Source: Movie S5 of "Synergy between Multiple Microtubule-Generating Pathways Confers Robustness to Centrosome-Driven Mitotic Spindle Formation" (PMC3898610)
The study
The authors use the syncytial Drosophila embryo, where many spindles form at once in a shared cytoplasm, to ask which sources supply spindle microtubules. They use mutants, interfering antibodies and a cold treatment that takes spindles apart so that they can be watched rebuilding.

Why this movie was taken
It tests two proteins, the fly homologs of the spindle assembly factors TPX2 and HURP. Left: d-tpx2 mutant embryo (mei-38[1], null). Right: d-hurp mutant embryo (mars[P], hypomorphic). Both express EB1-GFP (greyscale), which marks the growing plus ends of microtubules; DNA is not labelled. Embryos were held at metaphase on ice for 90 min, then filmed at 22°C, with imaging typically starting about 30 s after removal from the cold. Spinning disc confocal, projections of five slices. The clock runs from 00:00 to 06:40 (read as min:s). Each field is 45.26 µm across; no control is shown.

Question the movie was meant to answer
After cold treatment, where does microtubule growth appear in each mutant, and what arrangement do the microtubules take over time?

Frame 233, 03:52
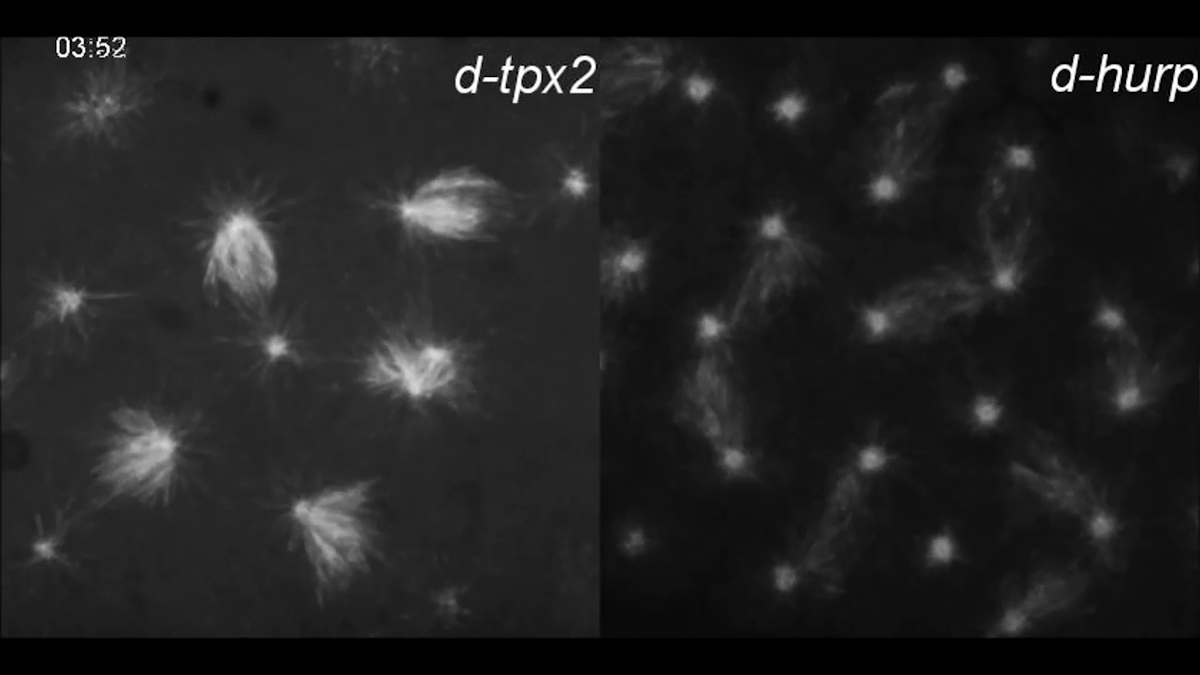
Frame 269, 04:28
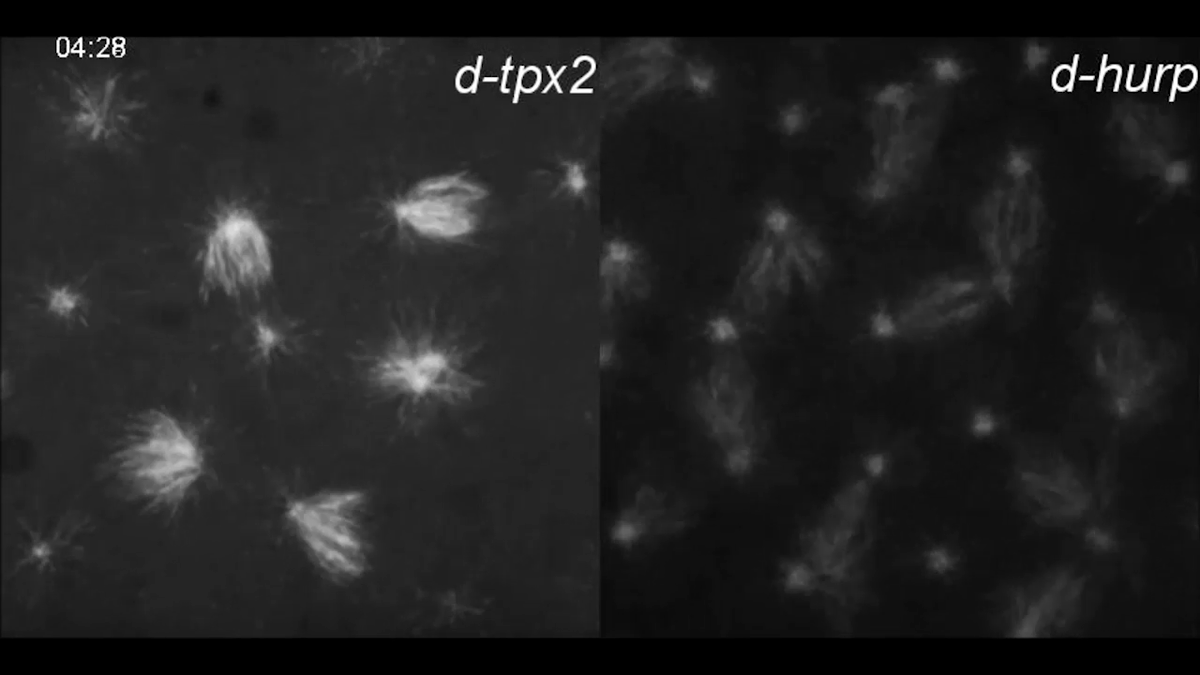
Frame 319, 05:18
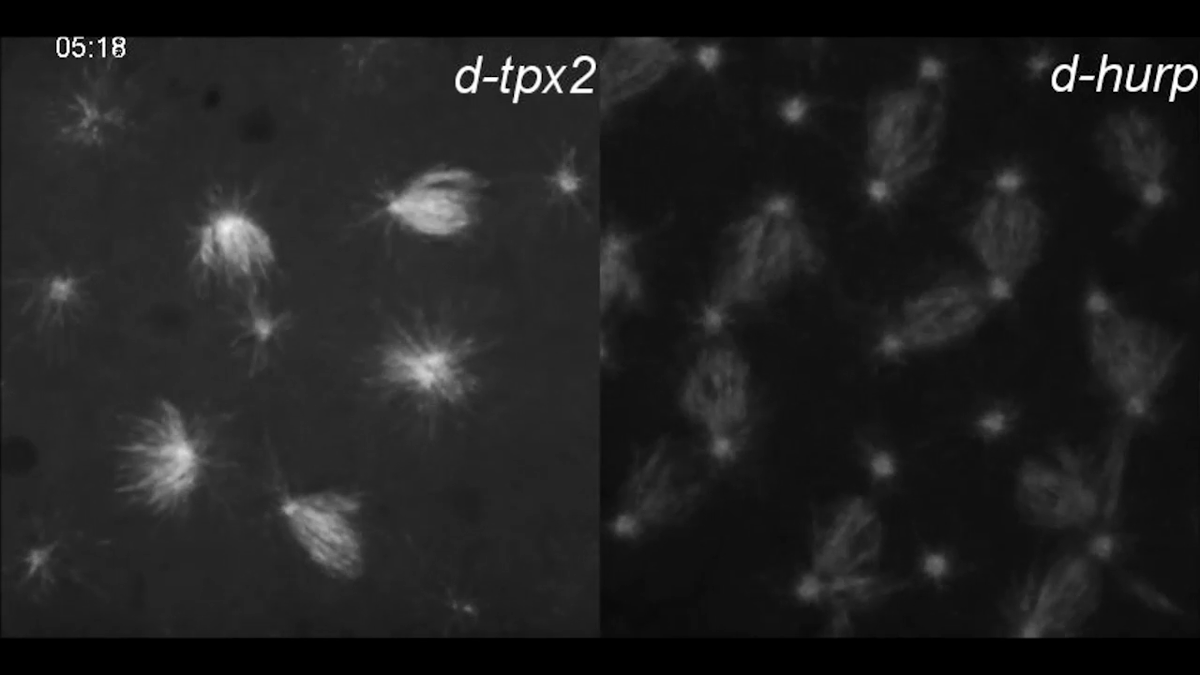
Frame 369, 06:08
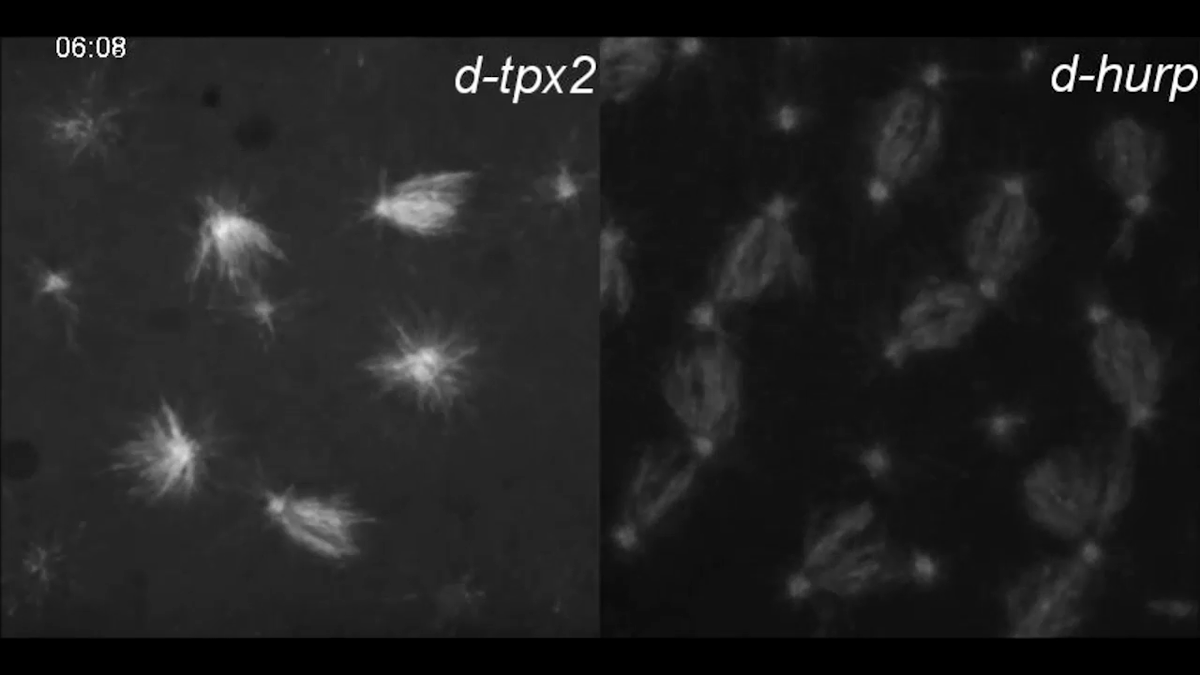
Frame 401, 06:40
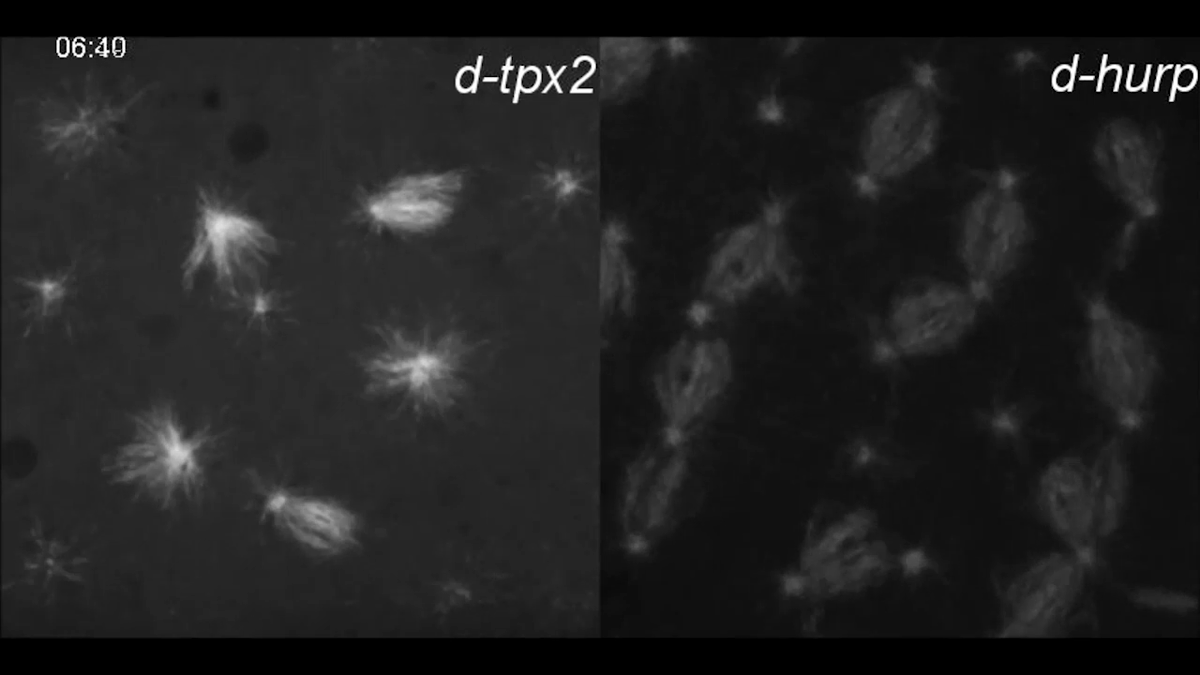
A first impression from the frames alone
Rebuilt d-hurp spindles link end to end into chains that apparently share poles, while other centrosomes stay unused. Seen: by 06:40 at least three groups of spindles lie in end-to-end chains joined at single EB1 foci, and several centrosomes nearby carry only small asters. Inference: if late growth captures whichever centrosome is closest instead of the original partner, each shared pole should leave one centrosome free, so the free centrosomes would be the other side of pole sharing. From other work, loss of Mars detaches centrosomes (PMC3617137), and the uncooled d-hurp embryo also has free centrosomes, so detachment may precede the cold. Multi-spindle chaining is not explained by the background.

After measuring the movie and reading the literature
Neighbouring rebuilt fly spindles share a pole
In one chilled and rewarmed fly embryo low in the protein HURP, 6 of the 10 spindles fully in view ended up sharing a microtubule centre with a neighbour, while at least three other centres went unused; the cause was not tested.

What could not be tested comes first. There is one cooled d-hurp embryo, without centriole or DNA label and without frames before cooling. The cause of pole sharing, its link to D-HURP and the original partner of any centrosome are therefore untested.

What is seen is clear. A spindle normally has two centrosomes of its own; here, at the last frame, 6 of the 10 spindles wholly in view end on an EB1 focus that also serves a neighbour. There are four such foci: two in a three-spindle row on the left, one in the centre, one at lower right with an edge-cut spindle. Two further contacts on the right are only bundles. Three foci, perhaps four, carry only small asters.

The four joints do not look like two normal centrosomes superimposed: their signal matches unshared foci, whereas adding a second copy clearly raises it. Shape is a weaker test, failing at 0.6 um and early in the movie, so a close, dim or deep second centrosome remains possible. No two foci are seen to merge.

Most joints form when bundles first appear, around frames 165-195, earlier than the first reader's window. One half-spindle on the left then reaches a pole its neighbour already uses. One spindle at the bottom loses a centrosome and takes another as the distances cross, though the crossing may be partly its result. So attachment can be flexible, on one event of each kind.

Several results speak against the wider reading. One spindle first grew towards a distant centrosome while nearer ones were available, so 'closest' is not established. The free foci are separate asters before any link forms, the paper attributes free pairs in uncooled d-hurp to nuclear fall-in, and two foci here start 5.7 um apart like such a pair. That free centrosomes are displaced partners is thus only compatible with the count.

Comparisons are one embryo each. Cooled controls show about four separate spindles. Cooled anti-Dgt6, also lacking chromatin-driven growth, shows a passing fan and then separate pairs. Uncooled d-hurp shows free centrosomes without shared poles. Density, furrow loss or damage may explain the difference.

Figure 3, Figure S2, the legends and the text passages read do not mention shared poles; Figures 1, 2, 4-7 and S1 were not viewed. Centrosome detachment in mars mutants and fused spindles with excess N-Mars are known, as is spindle collision. What is new is persistent single-focus sharing during regrowth.

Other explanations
1. Pre-existing damage: detached centrosomes and nuclear fall-in before cooling. For: the S4 legend names nucleus-less centrosome pairs in d-hurp, visible; foci 14 and 17 begin 5.7 um apart, like such a pair, and all free foci exist early. Against: fall-in adds free centrosomes but does not itself make two spindles share one. About 60% that it contributes.
2. Two centrosomes overlapping in projection. Against: no brightness doubling at 4 of 4 joints. For: splits of 0.6 um or less, or a dim or deep second centrosome, cannot be excluded. About 20%.
3. Loss of furrows that separate spindles (cold, anoxia or mutation). For: known cause of spindle collision (PMC10153138). Against: control and anti-Dgt6 embryos had the same cold without stable chains. Furrows not imaged. About 20% as contributor.
4. Nuclear density or embryo-to-embryo variation rather than D-HURP loss. One d-hurp embryo against about four control spindles. About 35% as the main reason for the difference.
5. Fusion by excess crosslinking as with GFP-N-Mars (PMC3617137). Against: spindle bodies stay separate and D-HURP is reduced. About 5%.
These are not exclusive.

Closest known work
Nearest opened: PMC3617137 (passages). mars null embryos have centrosome detachment, asters and 30% monopolar figures; GFP-N-Mars overexpression makes spindles stack and fuse, with tripolar figures. Left as new: in cooled mars[P], separate spindles persistently end on one shared EB1 focus (4 joints, one embryo), with 1 capture and 1 switch seen live.
PMC3898610 (opened; source): nearest-centrosome attachment stated for d-tpx2, free centrosome pairs for d-hurp; no shared poles in passages read.
PMC10153138 (passages): neighbouring spindles fuse after Btsz depletion and in cited furrow mutants; cause differs.
PMC3276186 (passages): detached and supernumerary centrosomes in imp-alpha2/imp-beta embryos; no shared poles in passages read.
PMC9910410 (search result only, not opened): free asters give dual spindles in D. ananassae; could be closer than judged.
PMC2705347, PMC9323100 (search results only): mars genetics; kinetochore-driven regrowth.

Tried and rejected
Automatic spot counts: unusable after about frame 160 because spindle texture is picked up; counts are by hand and only named foci tracked. First width measure was window-limited (0.65-0.70 um for all); replaced by one with a synthetic split, which by shape still fails at 0.60 um and at frames 50-110. First script failed for memory. Nearest-centrosome rule: 1 for, 1 against. Merging of two foci into a shared one: looked for, not seen. Full-field matching of free to shared foci: not possible without identities before cooling.

